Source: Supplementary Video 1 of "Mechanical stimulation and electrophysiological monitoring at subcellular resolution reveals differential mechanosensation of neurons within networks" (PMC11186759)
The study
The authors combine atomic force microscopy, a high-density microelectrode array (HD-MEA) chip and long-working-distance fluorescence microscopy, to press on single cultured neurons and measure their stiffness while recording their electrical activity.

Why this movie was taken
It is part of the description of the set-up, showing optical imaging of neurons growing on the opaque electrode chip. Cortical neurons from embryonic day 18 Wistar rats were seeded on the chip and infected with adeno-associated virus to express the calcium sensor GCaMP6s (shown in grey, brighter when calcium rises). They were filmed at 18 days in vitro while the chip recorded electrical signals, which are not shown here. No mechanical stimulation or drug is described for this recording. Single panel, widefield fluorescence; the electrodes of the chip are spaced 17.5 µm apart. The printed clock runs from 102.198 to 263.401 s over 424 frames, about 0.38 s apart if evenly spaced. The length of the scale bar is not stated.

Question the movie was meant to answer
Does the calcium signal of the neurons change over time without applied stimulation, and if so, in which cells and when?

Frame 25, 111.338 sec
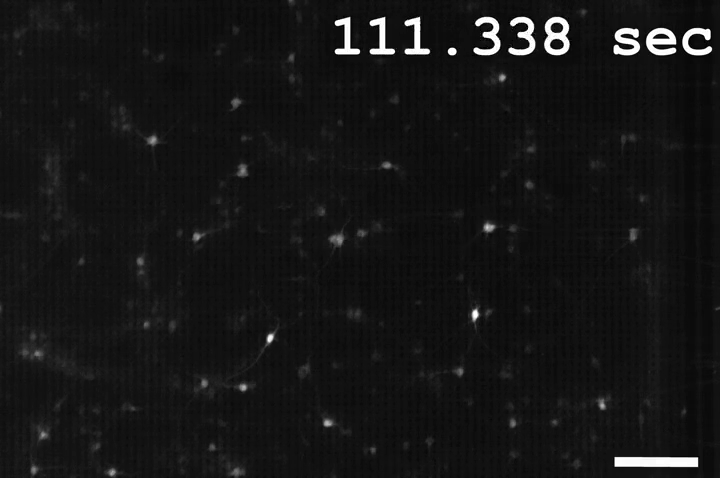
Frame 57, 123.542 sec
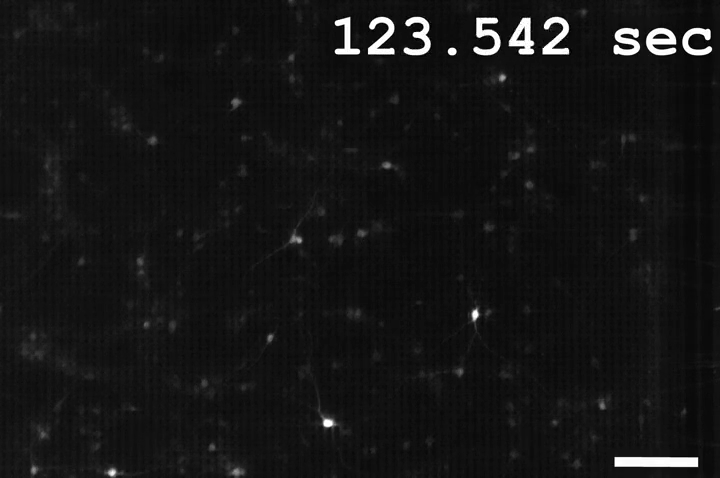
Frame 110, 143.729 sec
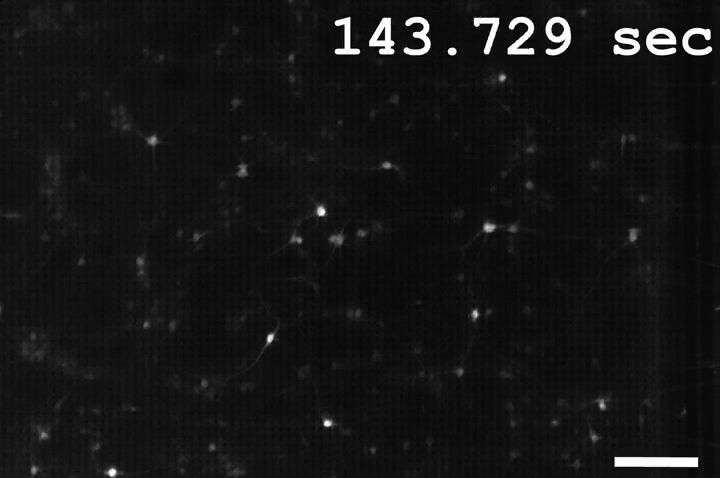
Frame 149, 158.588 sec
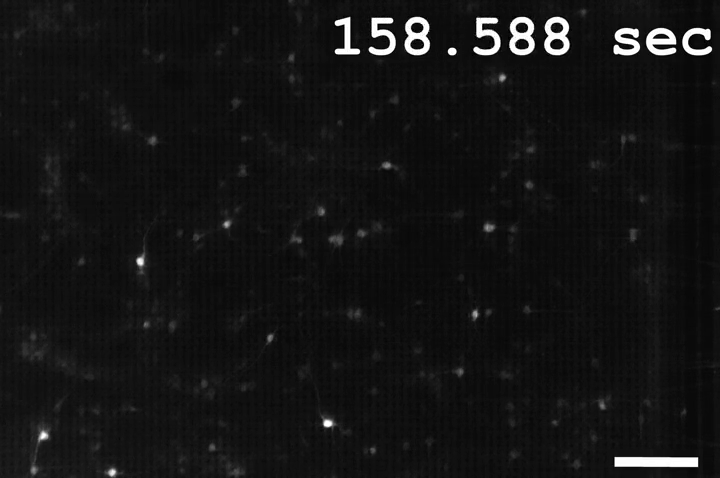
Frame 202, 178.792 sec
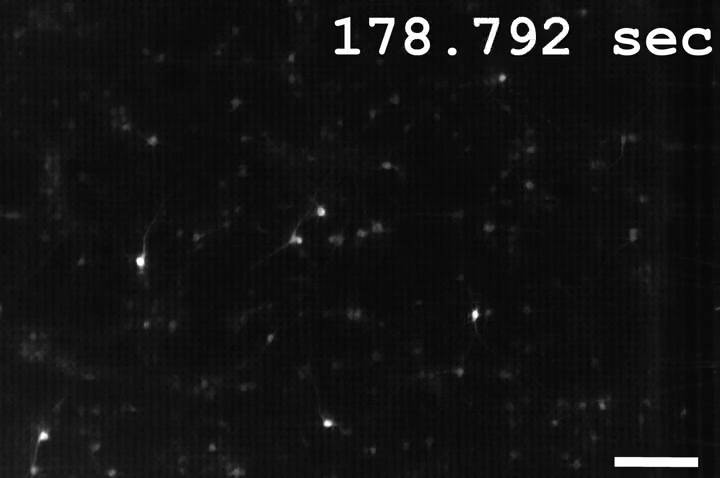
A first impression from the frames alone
The large central neuron joins core volleys at nearly regular 15 s intervals for much of the movie. The notes say this cell joins fewer than half of the volleys and suggest slow recovery. Listing its clear recruitments adds structure: 106.4, 136.1, 150.8, 166.6, 181.8, 198.4, 213.5, 236.0, 242.1 and 252.3 s. From 136.1 to 213.5 s the five intervals are 14.7 to 16.6 s, while the core fires about every 4 s. The first gap, 29.7 s, is about twice that, and the missing beat near 121 s falls in the long core silence. The order breaks after 213.5 s, when the cell joins at 236.0 and again about 6 s later, so an absolute 15 s refractory period cannot explain it. Inference: a slow process sets when core input can drive it, such as an after-hyperpolarisation, pump current, slow inhibition or an infraslow network rhythm. The pattern was picked out after the fact from few events, so it needs testing.

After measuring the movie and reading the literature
Large neuron joins network bursts about every 15 s
In one stretch of about 77 seconds, one large cultured neuron (of 34 tested) gave a big calcium rise roughly every 15 seconds while its neighbours fired together about every 4 seconds, but it also gave a small rise in between, the rhythm later broke down, and the cause was not tested.

Two tests that a mechanism would need could not be run: voltage or spikes of this cell with blockers, and a longer recording. What follows is one stretch, in one cell, in one movie.

In this unstimulated culture a core of neurons brightens together about every 3.8 s, 37 volleys in 161 s. A large neuron near the centre makes a clear calcium rise in 10 or 11 of them. A fixed threshold recovers all ten events listed by the first reader and one that was missed, at 226.0 s. Dendrites light up with the soma, the signal is not saturated and neighbours follow other schedules, so the events are real and belong to this cell.

Between 136.1 and 213.5 s the large rises come at 14.5, 16.0, 15.2, 16.4 and 15.3 s, which is 5 of the 9 intervals in the movie. Scanning window lengths against random choice of volleys gives P of 0.0003 to 0.002, or about 0.01 to 0.07 after allowing for the 34 cells tested. None of the 33 others has a run longer than three intervals. But the result depends on what counts as an event. The soma gives a small rise at 209.3 s and perhaps one at 192.5 s, inside the stretch. Adding the first gives P=0.004 to 0.014, which does not survive correction; adding both gives 0.09. The rhythm concerns large responses, not silence between them, and chance remains open.

Elapsed time seems to matter. Of ten large rises none followed the last within 5 s, while 5 of 6 volleys at 13-18 s were joined. Simulated recovery makes a five-interval run more likely, though still only 1-2%. Recovery is not sufficient. The cell ignored volleys at 128.1 and 133.1 s after 22 and 27 s of rest, the second among the strongest, and then joined a weaker one. It ignored the strongest volley, at 103.7 s. It later gave a large rise 6 s after a small one, and rise size does not grow with rest. Joined volleys engage more other cells overall (P=0.016), but not among strong volleys alone (P=0.18). My inference is graded recovery combined with variable network recruitment; an intrinsic clock is not shown.

The source figures and supplement text that I read do not report this, and the other three movies cannot test it. Published cultures already show recurring, partly periodic sub-population patterns and slow fatigue shaping burst timing. This is a modest single-cell case of that kind.

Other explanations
1. A cell-intrinsic 15 s clock (after-hyperpolarisation or pump current), about 10%. For: joining rises with elapsed time up to 18 s; CA1 slow AHPs reach 20-30 s after 150 spikes. Against: skips after 22-27 s rest, a 6 s repeat, no amplitude recovery, no whole-movie phase locking for ten events. Needs voltage and blockers; cannot be run.
2. A sub-assembly that takes part only in some volleys, about 15% as sole cause. For: the region at (153,222), perhaps a process of the cell at (141,262), joins 8 of the 11 and 4 of the other 26 volleys, family-wise permutation P=0.033; the cell at (141,262) shares the 198, 213 and 226 s events. Against: P=0.065 among strong volleys, and that cell is silent before about 143 s.
3. Coincidence picked after the fact, about 20%. For: one stretch, 1 of 34 cells, broken later, not significant after correction once the 209.3 s rise counts. Against: corrected P about 0.01-0.07 for large rises.
4. Imaging artefact, below 1%: dendrites follow the soma, signal unsaturated, neighbours differ.

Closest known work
Nearest: PMC4815764, opened. Rat cortical cultures at about 3 weeks on a high-density array; bursts come as recurring patterns of sub-populations, and similar patterns recur consecutively and periodically. Same: recruitment varies from burst to burst with slow structure. Differs: unsorted population patterns, cycles of 28-66 bursts (about 195 s in one culture). Left as new: one identified cell with large responses at about every fourth volley for 77 s.
PMC3795681, opened: cortical cultures with GABA-A blocked; fast and slow fatigue explain burst intervals, semi-regular regime (CV about 0.5), Poisson-with-refractory statistics. Same: slow fatigue and partly regular timing. Differs: whole-network events.
PMC5802926, opened: rhythmic superbursts in hippocampal cultures; different time structure.
PMC8730529, opened: slow AHP in CA1 up to 20-30 s after 150 spikes, partly Na-K pump; a possible mechanism, not tested here.
PMC6214252 and PMC3704913, not opened, abstracts only: bursting in cultures.

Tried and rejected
Repeated frames, saturation and two-cell mixing: not found. Core volley strength as predictor: not significant (P=0.075). Amplitude recovery with rest: none. Flat random selection: poor for large rises. Strict 15 s clock through the movie: not supported for ten events (P=0.10-0.15). Fig. 3a as this cell's trace: does not match by eye.

